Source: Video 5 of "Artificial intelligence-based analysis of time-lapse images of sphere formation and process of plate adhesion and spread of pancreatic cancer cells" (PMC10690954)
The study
The authors grow spheres from five epithelial and three mesenchymal human pancreatic ductal adenocarcinoma cell lines, film them by time-lapse, and measure areas with deep learning software, to compare how whole cell masses behave on a culture surface.

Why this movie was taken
It belongs to the set in which ready-made spheres are followed on normal plates. PK-8 is an epithelial line. Cells (3,000 per well) were grown for 7 days in a low-attachment 96-well plate, then the sphere was moved to a flat-bottomed normal 96-well plate in growth medium. Single panel, greyscale, apparently transmitted light, with no fluorescent marker described; 4x objective, one image every 15 min. The printed clock (hours:minutes) runs from 0:00 to 60:45. No scale bar is visible in the frames seen.

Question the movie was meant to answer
How does the sphere behave over time after transfer to a normal plate, in its position, size, appearance and relation to the plate surface?

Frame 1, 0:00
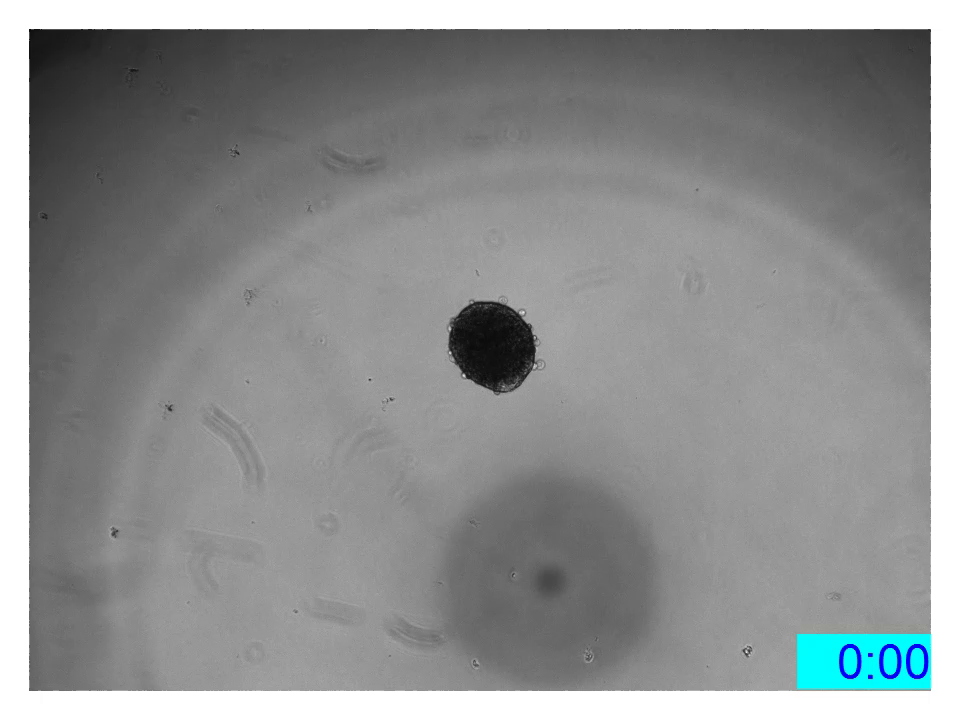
The PK-8 cells have built a compact, cohesive tissue ball and have not yet visibly engaged the plate. During seven days on a low-attachment surface, pancreatic cancer cells of this epithelial line could hold on only to each other. In epithelial spheres generally, E-cadherin junctions coupled to contractile actomyosin pull cells together and smooth the outer surface. The near-circular, sharply bounded outline fits that, although no junction marker is shown here. The mass blocks most of the light because it is many cells thick; a slightly more translucent rim on one side suggests thinner or looser tissue there. About a dozen round, refractile cells cling to the outside, probably loosely attached, dying or shed cells that never joined the packed mass, but this frame cannot tell which.

The normal plate now offers a second adhesion partner. Serum proteins such as fibronectin and vitronectin typically coat such plastic and bind integrins, so cell–substrate traction will compete with cell–cell cohesion. The sphere could stay round and drift, anchor, or flatten as border cells crawl out as a sheet. At present no lamellipodia or spread cells surround it, so it appears to be resting on the plate rather than spreading. The large blurred disc nearby is out of focus and not a second sphere.

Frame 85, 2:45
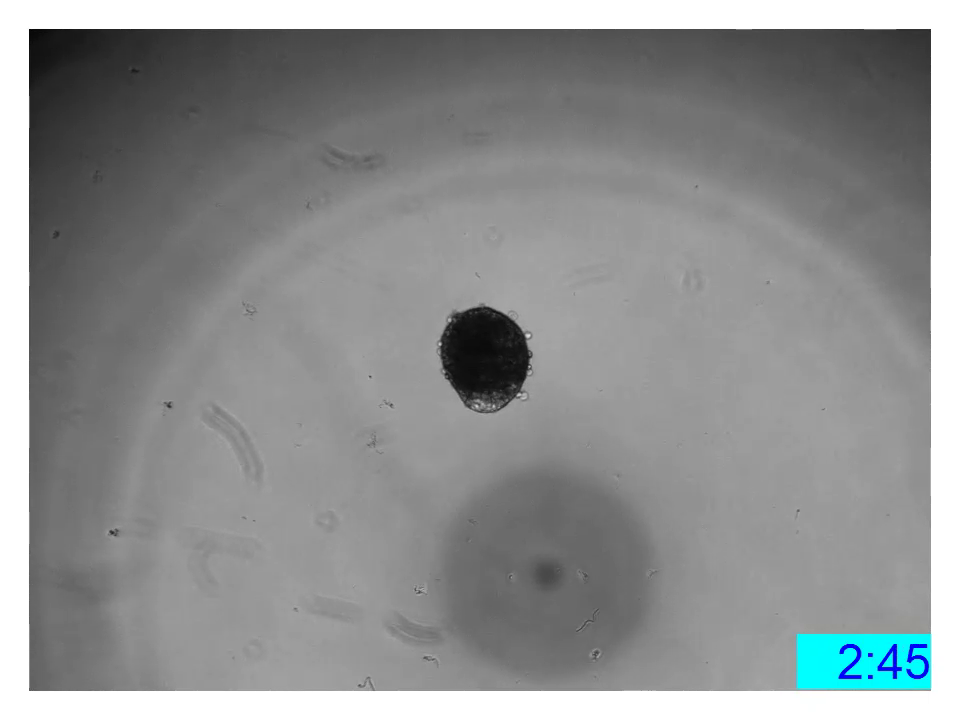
The PK-8 sphere is turning as a coherent body while its translucent pole becomes a bulging cap. The attached round cells and the pale pole shift together by about 20–25 degrees, and the mass moves roughly a tenth to a fifth of its diameter toward the cap side. Cells holding their relative places while the whole ball turns means cell–cell cohesion still dominates and any grip on the plate is weak or local. Loose particles also move nearby, so medium flow could be turning it; uneven traction beneath could too.

The cap enlarges gradually from a thin rim, lengthening the sphere. Its smooth, continuous edge suggests a coherent surface layer around thinner tissue, or perhaps a fluid-filled cavity like those that ion and water transport inflate in other epithelia. Tilting could instead bring an existing pale region into profile. Further swelling without more rotation would favour real growth. No protrusions or flat cells extend from the cap, so outgrowth onto the plate is not yet evident.

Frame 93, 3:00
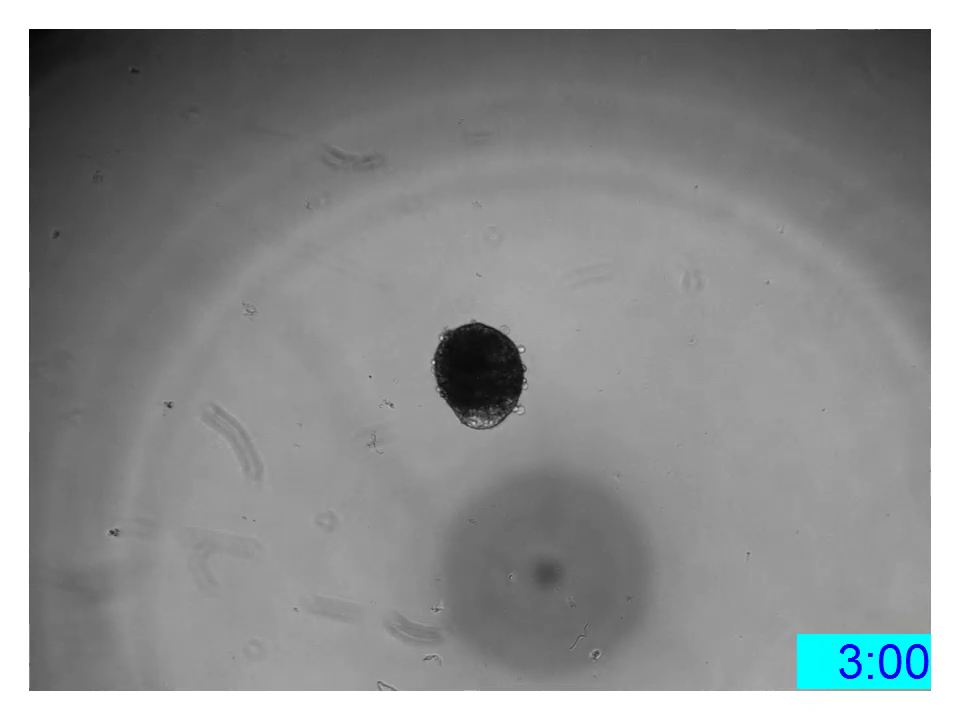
The PK-8 sphere is still unanchored, and medium flow is probably carrying it across the plate as one body. In 15 minutes it slides about a fifth of its diameter toward its translucent cap, as far as or farther than its whole displacement over the preceding 2 h 45 min. A loose thread well away from it shifts by almost the same distance in the same direction, while other particles and the well's edge stay put. That shared motion weakens the uneven-traction idea and argues against a stage shift. Convection is a likely driver, though its source cannot be seen.

Cohesion holds: the attached round cells keep their places around the rim, and the sphere turns only 2–3 degrees. The cap neither swells nor flattens measurably during this nearly rotation-free move, so there is still no evidence of active cavity inflation. No spread cells or protrusions appear; any integrin contacts must be too few or too weak to hold it.

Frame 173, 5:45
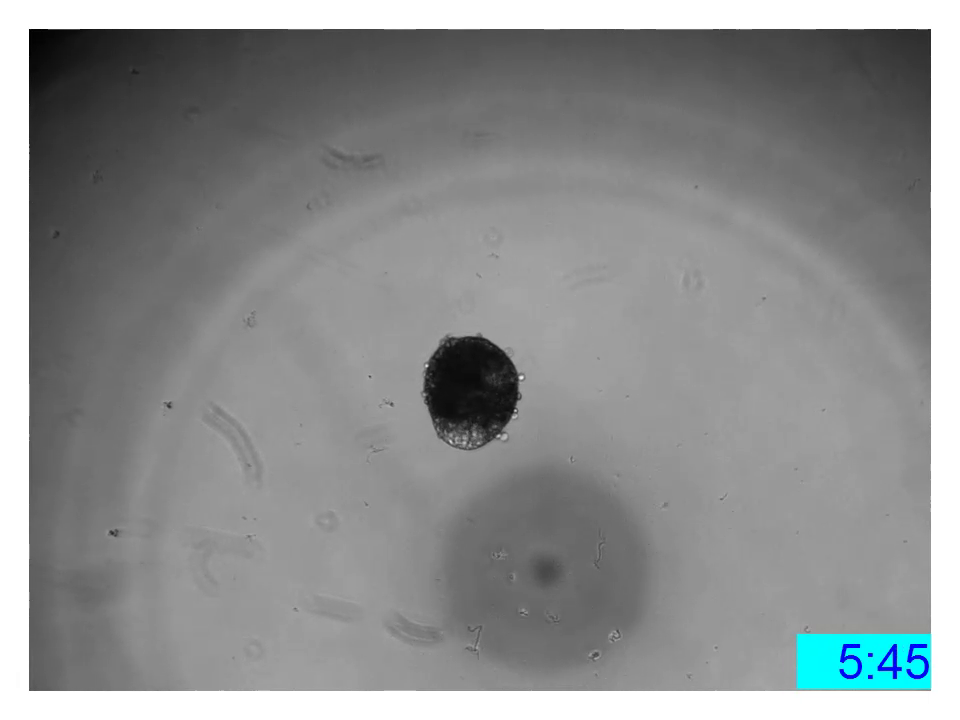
The PK-8 sphere has nearly stopped travelling, but it keeps turning slowly and enlarging at its translucent pole. Most of its drift falls in the first half hour. The attached round cells then continue around the rim together, about 15 degrees in all, so cohesion still holds and the base is not firmly fixed. The loose thread also slows after about 4:15, so weakening flow explains the pause as well as early adhesion does.

After travel slows, the opposite pole stays nearly still while the cap advances. The sphere lengthens by about 7% and widens by about 5%, which strengthens the case for real expansion, although rolling could still expose more pale tissue. The cap now shows bright spots separated by darker lines, suggesting looser cells or small fluid pockets under a continuous outer layer. A second pale patch appears within the dark flank, so thinning, fluid accumulation or internal cell loss may not be confined to one pole. No cells spread onto the plate.

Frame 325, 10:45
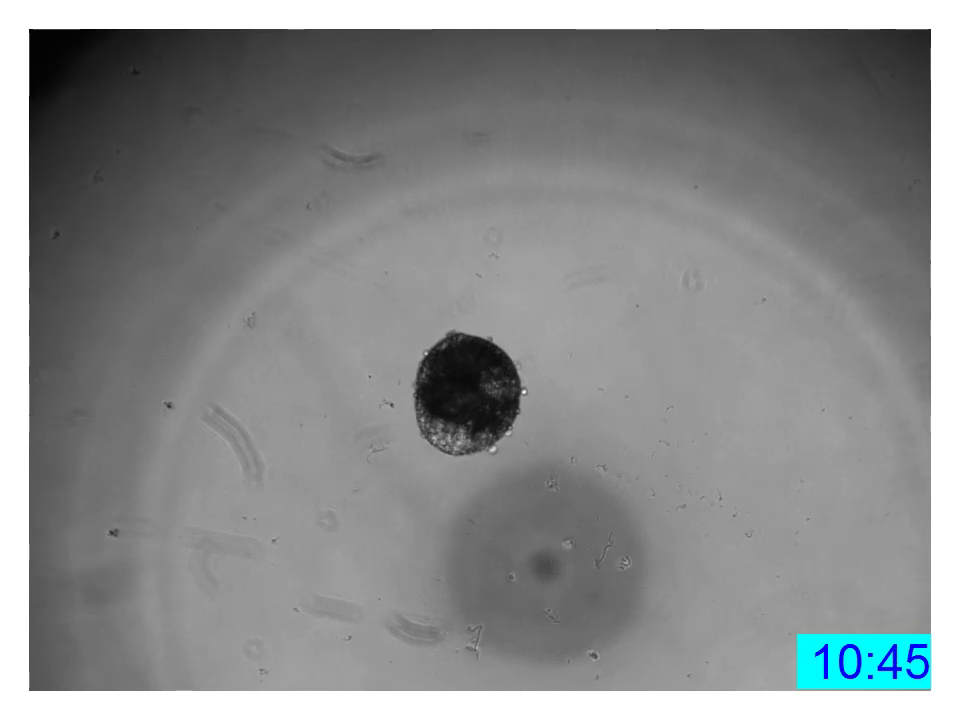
The PK-8 sphere is now expanding almost in place while turning more slowly. It widens by about 11% and lengthens by about 8%, gradually, for roughly 20% more projected area. The attached round cells advance together around the rim by only 12–14 degrees in five hours. Loose clumps nearby keep drifting, so weakened flow alone now explains the arrest less well; weak, local adhesion probably adds drag, without yet stopping rotation.

The pale tissue broadens at the cap and along its flank, and the second patch becomes clearer while rotating with the mass. Growth in both visible directions makes simple reorientation unlikely. Division alone would probably not enlarge a packed mass this quickly, so internal loosening or fluid accumulation fits better, possibly through ion and water transport or breakdown of inner cells. Partial flattening could also widen and thin it, but the outline remains sharp and rounded, with no cells spreading onto the plate.

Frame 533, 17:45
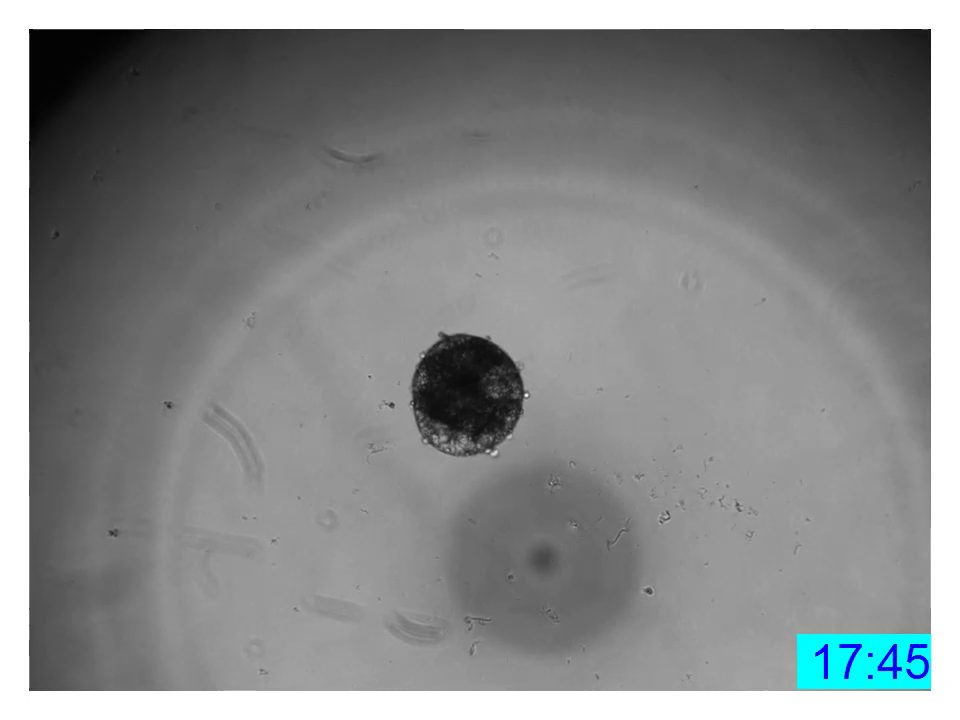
The PK-8 sphere contracts and then swells again while holding its place, which looks more like a fluid-filled tissue losing and regaining volume than steady growth. It keeps swelling until about 11:15. By 12:45–13:00 it has shortened by about 8% and narrowed by about 5%, its pale cap has shrunk, and it has lost about 12% of its projected area. It then enlarges steadily, slightly more in width, ending a little larger and rounder than before. Division cannot explain the loss. A slow leak through the surface layer, resealing and refilling by ion and water transport, would fit, as in cysts of other epithelia. Actomyosin contraction followed by relaxation is an alternative; no burst or contractile marker is visible.

The attached round cells turn only a few degrees, and the sphere's centre barely moves even as loose clumps drift after about 14:15. This strengthens the case for adhesion to the plate. The rim remains sharp, with no spreading sheet; a small knob now protrudes opposite the cap, perhaps a cell being extruded.

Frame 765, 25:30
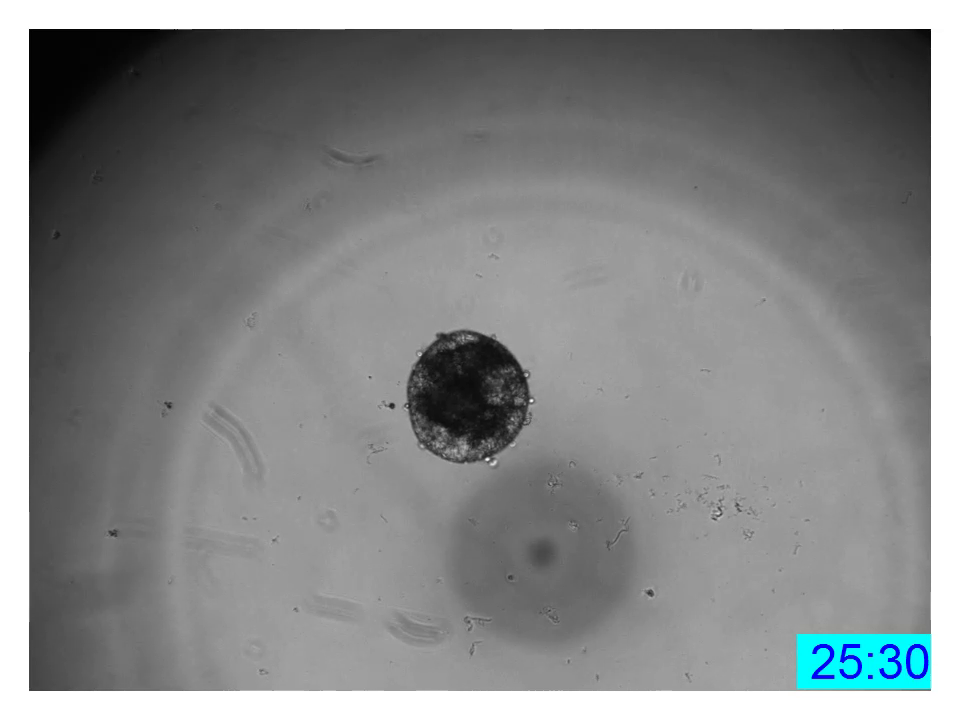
The PK-8 sphere continues to inflate almost in place, apart from one small setback, and pale tissue now nearly encircles its dark core. Width and length each grow by about 8–9%, adding nearly a fifth to the projected area. In the middle, between about 20:45 and 21:45, it loses some 5% of that area and needs about two hours to regain it. This second dip is half as deep as the one after 11:15, but follows the same slow course, as a partial leak that closes again would; a brief contraction remains possible. The attached round cells move mainly outward and turn only a few degrees, so the surface itself is expanding. Division may add volume over eight hours, but would not by itself make the mass paler or reverse its growth. Fluid accumulation in several pockets, perhaps driven by ion and water transport, explains these changes better. Looser packing or death of inner cells could contribute, since no viability or lumen marker is shown.

A new pale pocket opens opposite the original cap, yet the outline stays smooth, suggesting that a cohesive outer layer holds the swelling together. The centre barely moves while a loose clump drifts away, consistent with weak anchorage. No cells spread onto the plate. The knob near the new pocket stays attached, so extrusion remains unproven.

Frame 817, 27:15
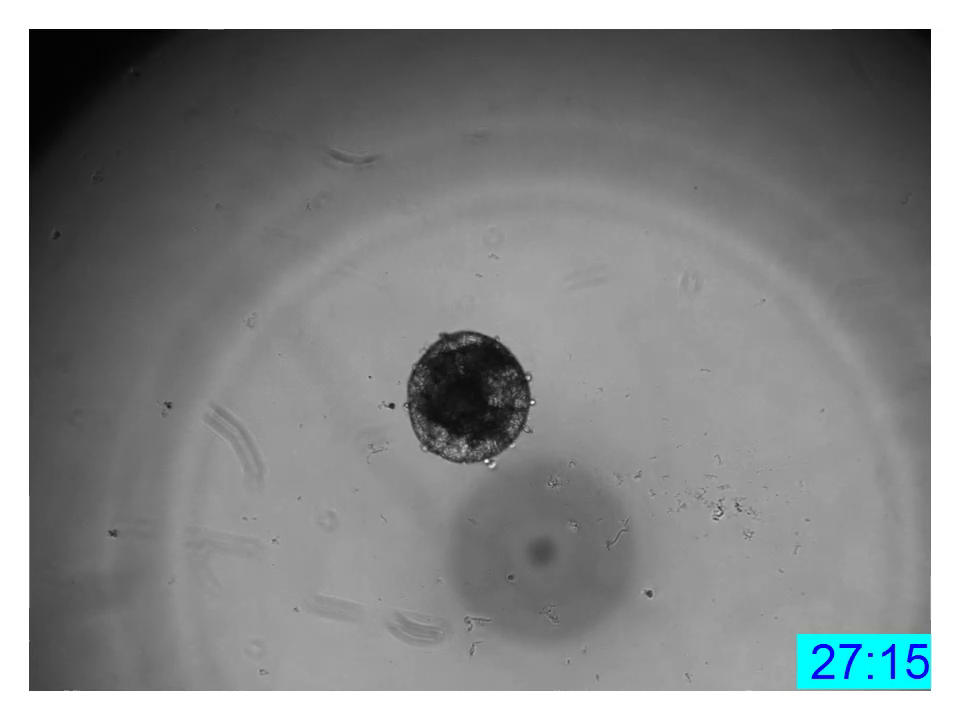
The PK-8 sphere keeps swelling until about 27:00 and then loses a little volume, probably because its outer layer starts to leak. Its projected area grows by another 3%, only slightly more slowly than over the hours before, as expected if fluid transport continues at much the same rate. In the next 15 minutes it gives back about 3%, ending at 27:15 almost exactly the size it was at 25:30. The two earlier dips also began with small losses, so this could be a slow leak that closes, or the start of a larger release. A brief contraction of the surface cells would look the same.

Inside, the pale tissue keeps its overall arrangement around the dark core and only its fine texture shifts, so no pocket visibly bursts or drains. Most attached round cells keep their order and turn by at most a few degrees while the centre holds still, consistent with a cohesive surface and weak anchorage. A looped fragment on the flank slips and changes shape more than its neighbours, suggesting loosely held material rather than a crawling cell. The knob stays attached, and no cells spread onto the plate.

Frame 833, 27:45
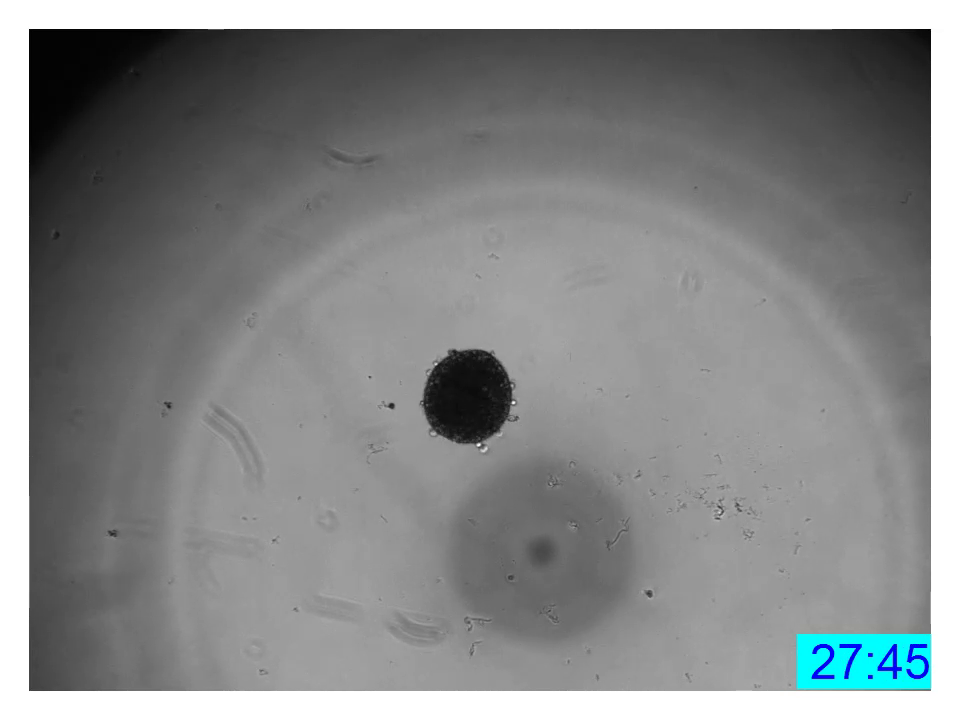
The PK-8 sphere abruptly collapses, most likely because fluid that had inflated it escapes through a breach or opened junctions in its outer layer. Its width and length shrink by about 26–28%, roughly halving the projected area; more than three-quarters of that loss comes in the first 15 minutes. The pale pockets close into an almost uniformly dark mass as the tissue packs together. If its height shrank similarly, it lost about 60% of its volume.

This far exceeds the earlier dips and strongly supports fluid-driven swelling over division or inner-cell death as the main cause. The 3% loss at 27:15 may have been the leak opening. In pancreatic organoids, disrupting the epithelial barrier is enough to make the lumen shrink (PMC12807866). Elastic recoil, probably aided by actomyosin, would expel the fluid; no rupture site or burst of debris is visible.

The attached round cells and the knob move inward in nearly unchanged order, with little rotation, and the centre holds still. Cohesion therefore survives, the surface shrinking fairly evenly, and no cells spread onto the plate.

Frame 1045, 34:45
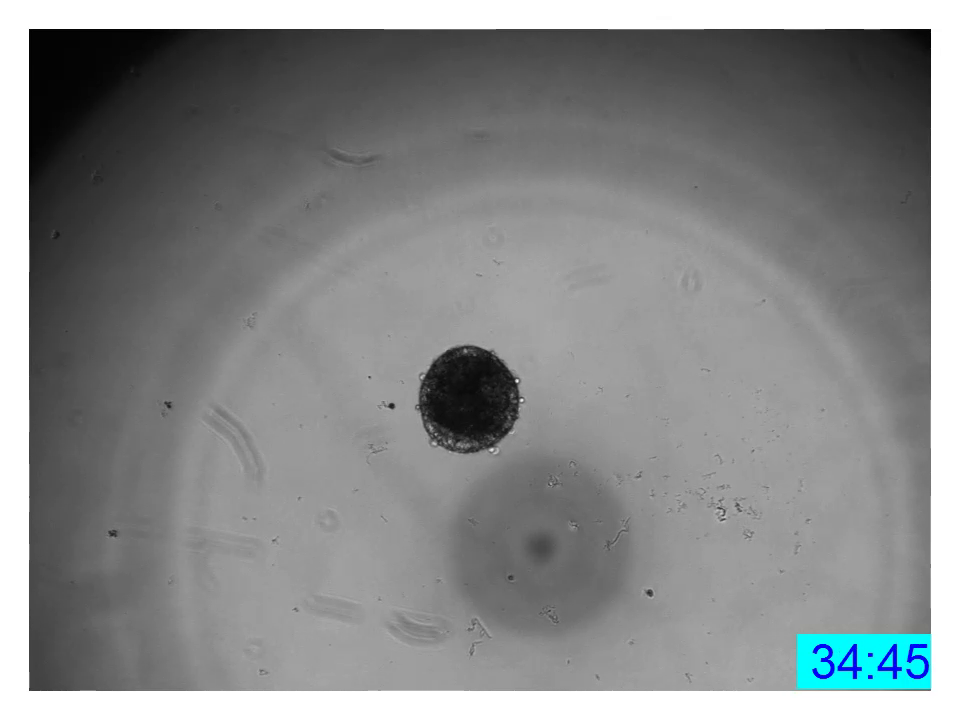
The PK-8 sphere finishes emptying and then refills, which implies that the breach has resealed and that fluid transport has survived. It loses a further 7% of its projected area by about 28:30, so the leak probably takes up to an hour to close. From about 29:00 it swells steadily until width and length are 15–17% above that minimum, recovering about a third of the lost projected area. If its height follows, this is at least as much volume per hour as in the long inflation before collapse, as expected if the same ion and water transport continues. Cell division could not repeat such a collapse and recovery.

The pale tissue reopens mainly at one pole, then extends along the flanks around an off-centre dark core, so fluid is probably collecting in peripheral spaces again. The smooth edge suggests that junctions are holding pressure.

Most attached round cells move outward in order, turning by up to about 10 degrees, but the looped fragment is no longer visible on the flank. The knob behaves differently: from about 29:30 it stays fixed while the rim swells past it and covers it. It is probably stuck to the plate or to the sphere's base rather than held by the moving surface. The centre barely moves and no cells spread, so anchorage remains limited.

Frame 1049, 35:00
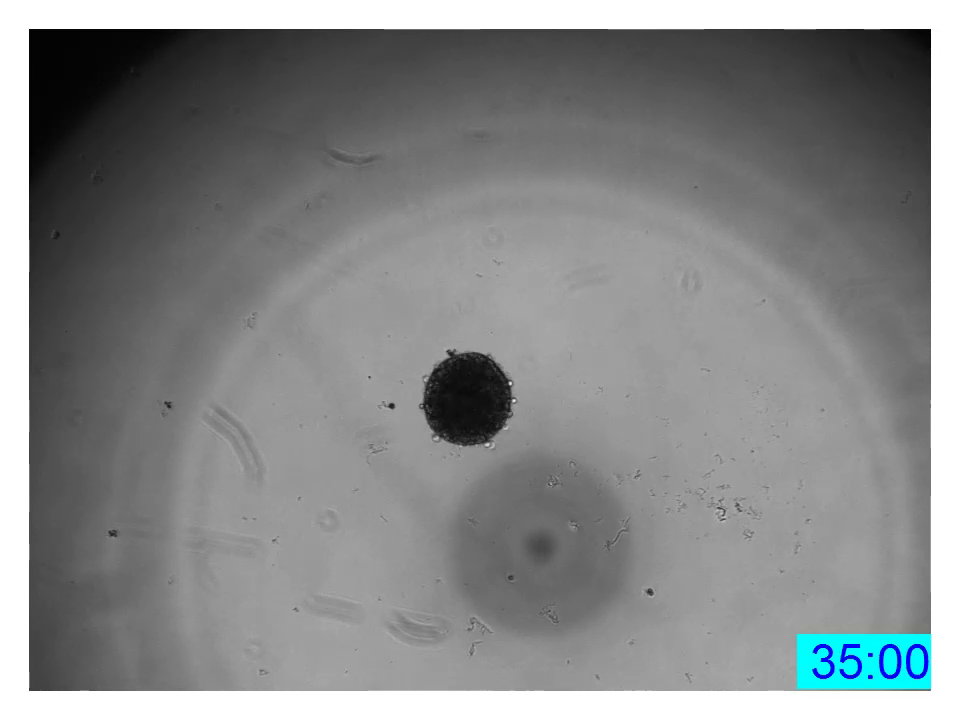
The PK-8 sphere collapses again, losing within 15 minutes most of what it regained since the first collapse. Its width and length fall by about 11–13%, nearly a quarter of the projected area and, if height follows, about a third of the volume. The pale pockets close and the mass returns close to its earlier collapsed size, probably set by the packed cells once most fluid has escaped. This strongly supports a cycle of filling and leakage.

This time the outer layer gives way at only about 81% of the diameter it reached before the first collapse. The resealed region was probably weaker, so a fixed size limit seems unlikely. A ragged dark tuft now shows at the rim, away from the main pale pole. It lies where the old knob came to rest after the first collapse, before the swelling surface covered it. The shrinking sphere has therefore probably uncovered old material stuck there, rather than pushed out new cells through the breach.

The attached round cells move inward in order with almost no rotation, and the centre stays put, so cohesion survives. No cells spread.

